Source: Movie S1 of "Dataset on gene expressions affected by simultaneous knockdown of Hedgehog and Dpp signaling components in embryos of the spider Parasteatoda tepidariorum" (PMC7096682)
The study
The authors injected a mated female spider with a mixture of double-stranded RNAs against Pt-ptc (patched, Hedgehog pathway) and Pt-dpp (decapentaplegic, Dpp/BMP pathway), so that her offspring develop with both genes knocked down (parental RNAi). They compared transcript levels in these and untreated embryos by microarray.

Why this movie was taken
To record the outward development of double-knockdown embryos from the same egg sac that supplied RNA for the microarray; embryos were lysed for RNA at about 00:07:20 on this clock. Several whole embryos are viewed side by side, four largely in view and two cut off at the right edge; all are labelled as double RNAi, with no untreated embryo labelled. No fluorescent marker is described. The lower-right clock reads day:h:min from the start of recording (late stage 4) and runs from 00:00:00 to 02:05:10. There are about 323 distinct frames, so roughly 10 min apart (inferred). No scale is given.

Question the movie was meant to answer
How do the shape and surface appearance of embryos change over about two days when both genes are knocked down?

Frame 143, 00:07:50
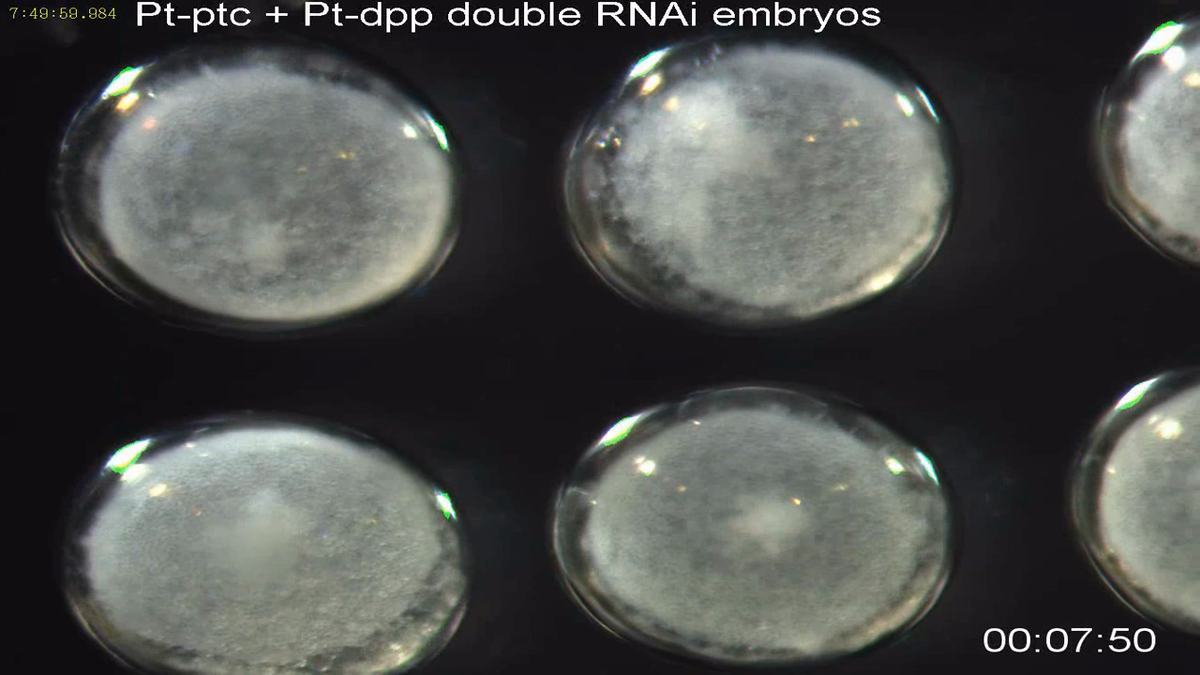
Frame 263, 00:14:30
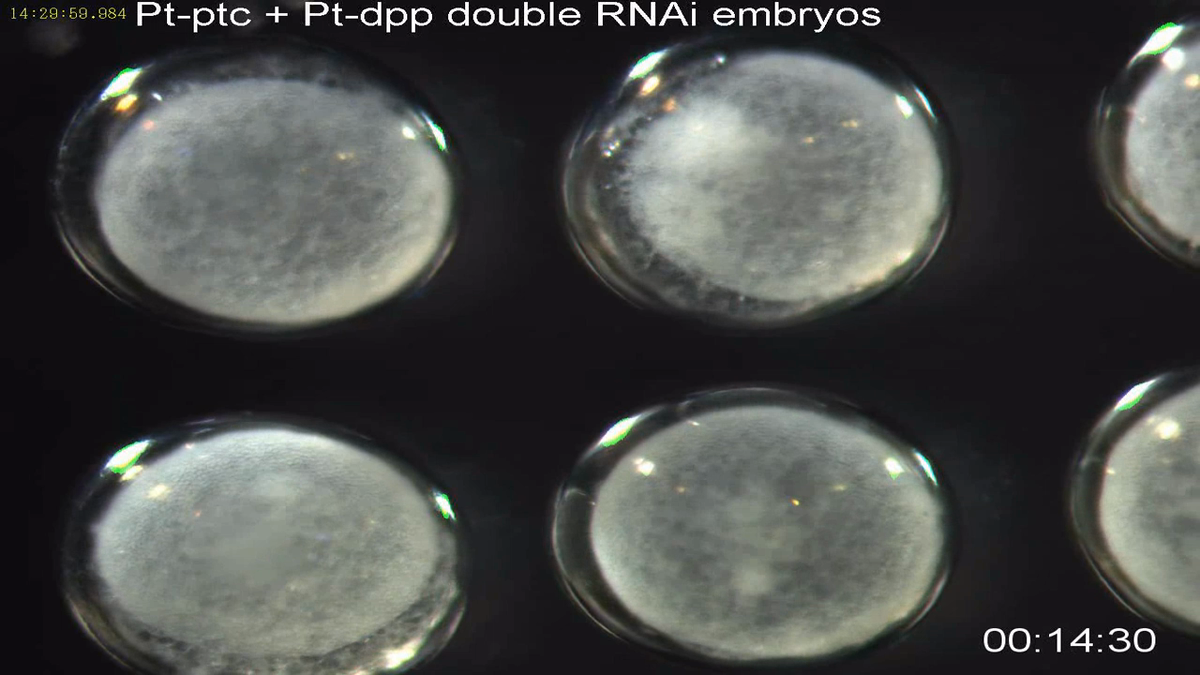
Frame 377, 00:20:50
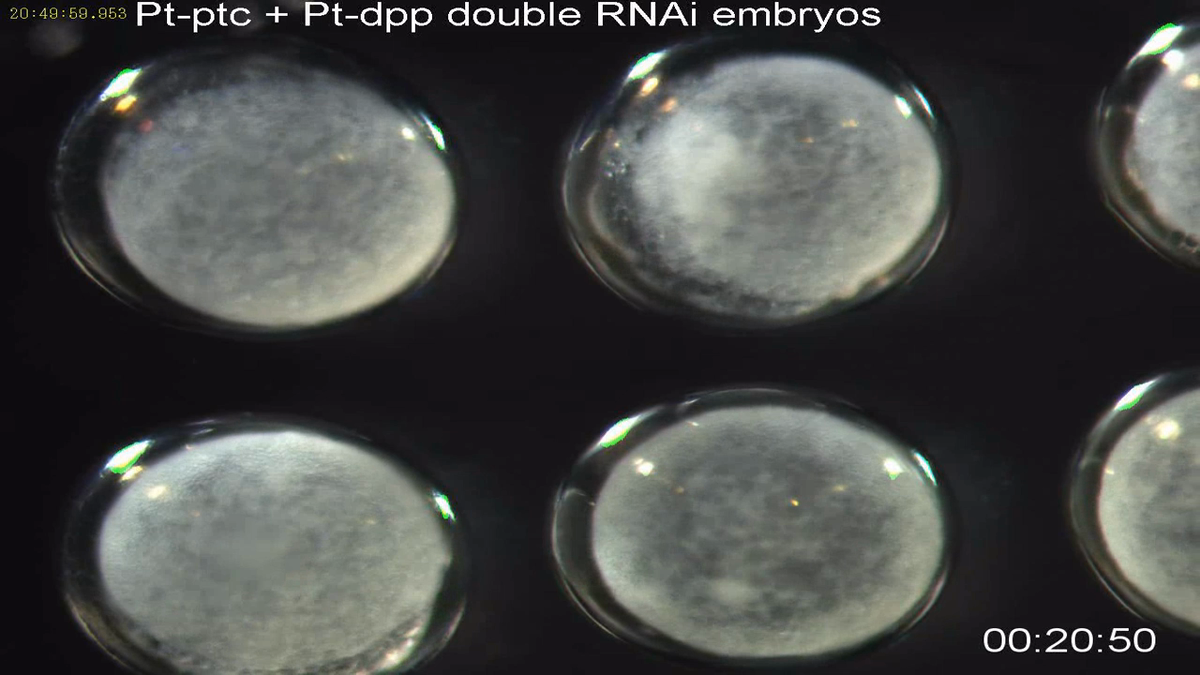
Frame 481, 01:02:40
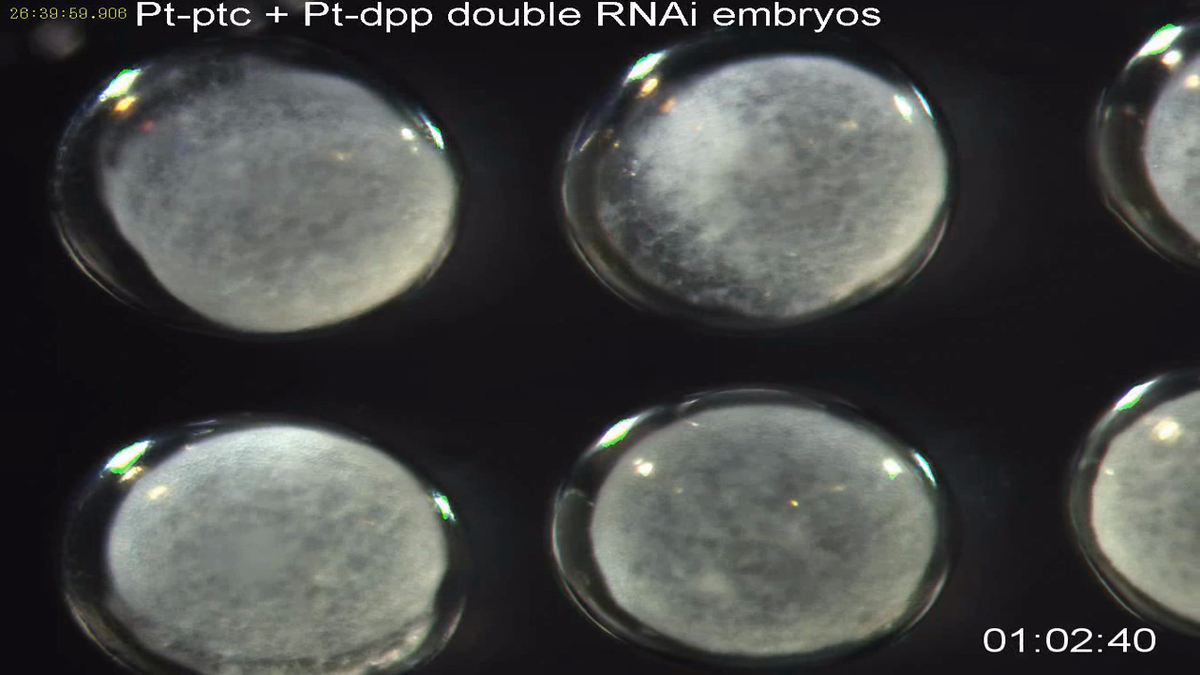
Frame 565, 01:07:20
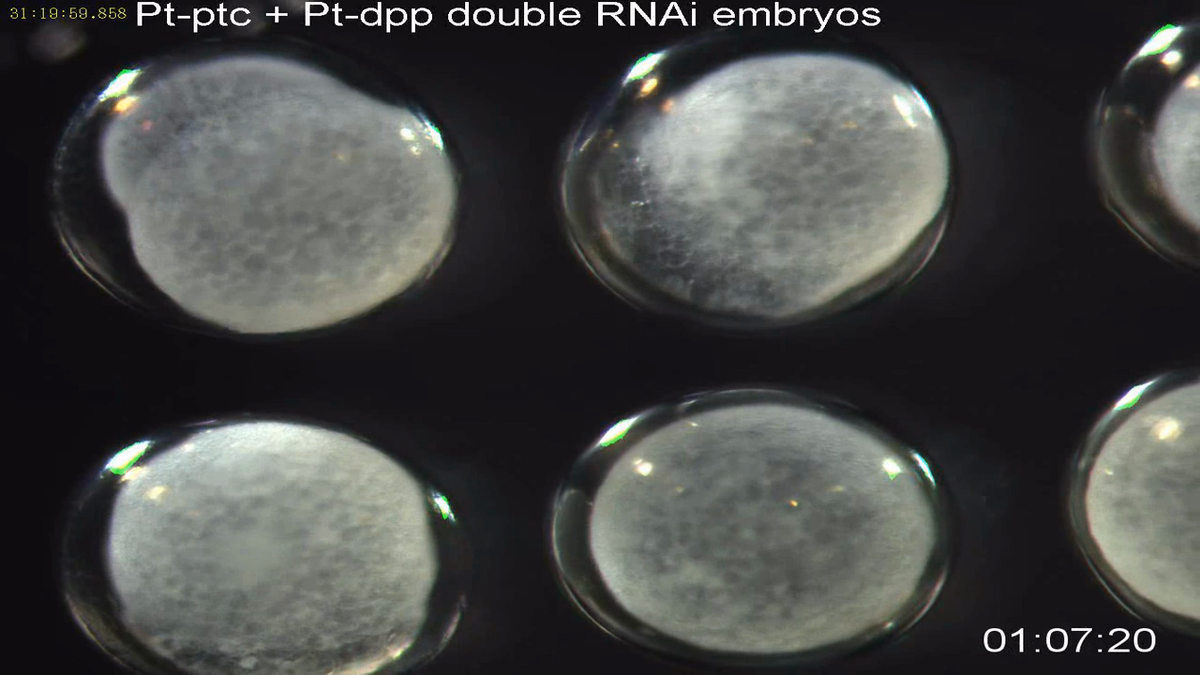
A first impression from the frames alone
A compact group splits from a diffuse remnant, moves outward, then stalls and drifts sideways. Seen: the compact group separates from the central remnant, reaches about halfway to the visible edge, then stays short of it and drifts roughly parallel to it as it fades, while the disc border does not move with it. Established: the cumulus stays central after ptc knockdown alone, and loss of Dpp does not itself stop its migration. Inference: either residual Patched allows partial migration, or double knockdown changes the phenotype, or this is other mesoderm/endoderm. The switch to sideways movement would suggest a lost outward cue or a barrier near the rim.

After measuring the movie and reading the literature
Cell clump leaves late, stops short, then drifts
In one of four spider embryos from a mother treated to silence patched and dpp together, a clump of cells that is probably the axis-setting cumulus leaves the disc centre late, travels about half the visible distance to the edge, stops, and then creeps sideways, mostly along with the tissue around it.

What cannot be tested comes first: these embryos carry no cumulus marker, and no untreated or single-knockdown embryo was filmed. Identity and cause are therefore inferred.

Spider embryos break their round symmetry when a cell clump, the cumulus, forms under the germ-disc centre and travels to the rim. The cumulus is reported to stay central after patched knockdown and to migrate normally after dpp knockdown. This movie shows embryos with both knocked down.

The reported sequence is real in 1 of 4 largely visible embryos. In the lower-centre embryo a bright thickening sits near the centre until about 9 h. A compact group then separates from a diffuse remnant and moves 52 px downward and 22 px left by 14.7 h, while tissue beyond its edge moves at most about 9 px. It covers about half the projected distance to the visible outline, or about a third of the arc on a curved egg (inference). It then slows sharply. From 18.6 to 26.6 h it shifts 26 px sideways, but tissue 30-55 px away on both sides shifts 11-18 px the same way. Much of this phase is therefore shared tissue movement, and full carriage is not excluded. The true disc rim leaves view by about 9 h, so no meeting with a barrier is seen. Fading by frame 481 is modest.

The group is probably the cumulus, from its origin and compactness. Siblings were lysed as late stage 5 at about 7 h 20, when a normal cumulus has reached the rim but this one was still central. That points to delayed, incomplete migration.

A bright group moved clearly more than nearby tissue in 3 of 4 embryos. Upper-left moved (66,71) against (23,15) px and then merged with the visible limb. Upper-right moved (-33,-14) against (-6,+3) px before becoming a broad bright area, so spreading is possible there. Lower-left is the counter-case: its spot moved (6,-15) against (3,-9) px. Incomplete patched knockdown that differs between embryos is the simplest explanation; rescue of movement by loss of dpp is possible but unproven.

The source paper says migration was impaired as after patched knockdown alone. It gives no track, late partial exit or variation. Its only figure shows gene staining, and no supplement was available. The primary 2010 patched paper was not read. This is a more detailed case of a known defect: 'impaired' here includes variable, partial movement. The lost-cue or barrier reading of the drift is not established.

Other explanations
1. Double knockdown changes the phenotype: loss of dpp lets a patched-depleted cumulus move more than in ptc RNAi alone. For: ptc alone is reported to leave the cumulus central with ectopic central opening, while a group moves in 3 of 4 embryos here and the paper reports no ectopic opening. Against: the authors describe impairment as in ptc single RNAi; dose unmatched; no control. About 13%.
2. Other internalised mesoderm or endoderm. For: no marker; spreading cells are expected at this stage, and the upper-right group becomes a broad patch. Against: in lower-centre a single compact body with the origin and look of the cumulus. About 15%.
3. Passive carriage or rotation. Rejected for the outward phase (52 px against at most about 9 px beyond the group edge). For the sideways phase it explains about 40-70%, and full passivity is not excluded because tracking is coarse. About 7% as the whole explanation.
4. Image drift or focus: shift 5-6 px and early; reflections stay fixed while the group moves. Under 3%.
5. Lost outward cue or rim barrier causing a turn: untested, and weakened because nearby tissue moves the same way and the true rim is out of view.

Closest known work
Nearest: PMC5574703 (passages opened): ptc RNAi cumulus stays in the disc centre with central opening; dpp RNAi does not affect cumulus migration or integrity. Same genes, singly. Left as new: the double-knockdown path, in which a group leaves late, stalls and drifts (1 of 4), and the variation between embryos.
PMC7096682 (opened): same movie; says only that migration is impaired.
PMC7128006 (passages): review; cumulus shifting requires ptc and is blocked by ptc RNAi.
PMC4618530 (passages): cumulus cells disperse at the disc edge in other spiders.
PMC7128004 (passages): normal cumulus leaves the primary thickening, reaches the rim and disappears while other gastrulating cells spread.
PMC11206446 (passages): altered Hedgehog signalling did not seem to change cumulus-cell gene expression.
PMC4982120, PMC7082966 (passages): background.
Akiyama-Oda and Oda 2010, the primary ptc paper, did not appear in the searches and was not read; it may describe partial migration.

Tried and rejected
Went against my reading: lower-left group motion (6,-15) is little more than nearby tissue (3,-9), so a claim that all 4 embryos show active departure was dropped. The sideways phase shares about 40-70% of its motion with tissue on both sides of the group. The 30 px ring in the outward phase shows some motion with the group, (-8,+9) overall and (-15,+25) on the right, which may be group edge or dragged tissue.
Tracking failures: first automatic track locked onto the bright egg rim. A check contour values were clipped by my mask and replaced in a check. First upper-left track jumped to the rim after about 10 h, so 2-10 h only is used. Lower-left track jumped between 10.7 and 12.4 h and was replaced by a shorter one. Single-patch tissue tracks scattered widely, so ring averages were used.
Image drift was rejected as the cause of outward movement. Searches for partial or sideways cumulus movement after patched knockdown found none.

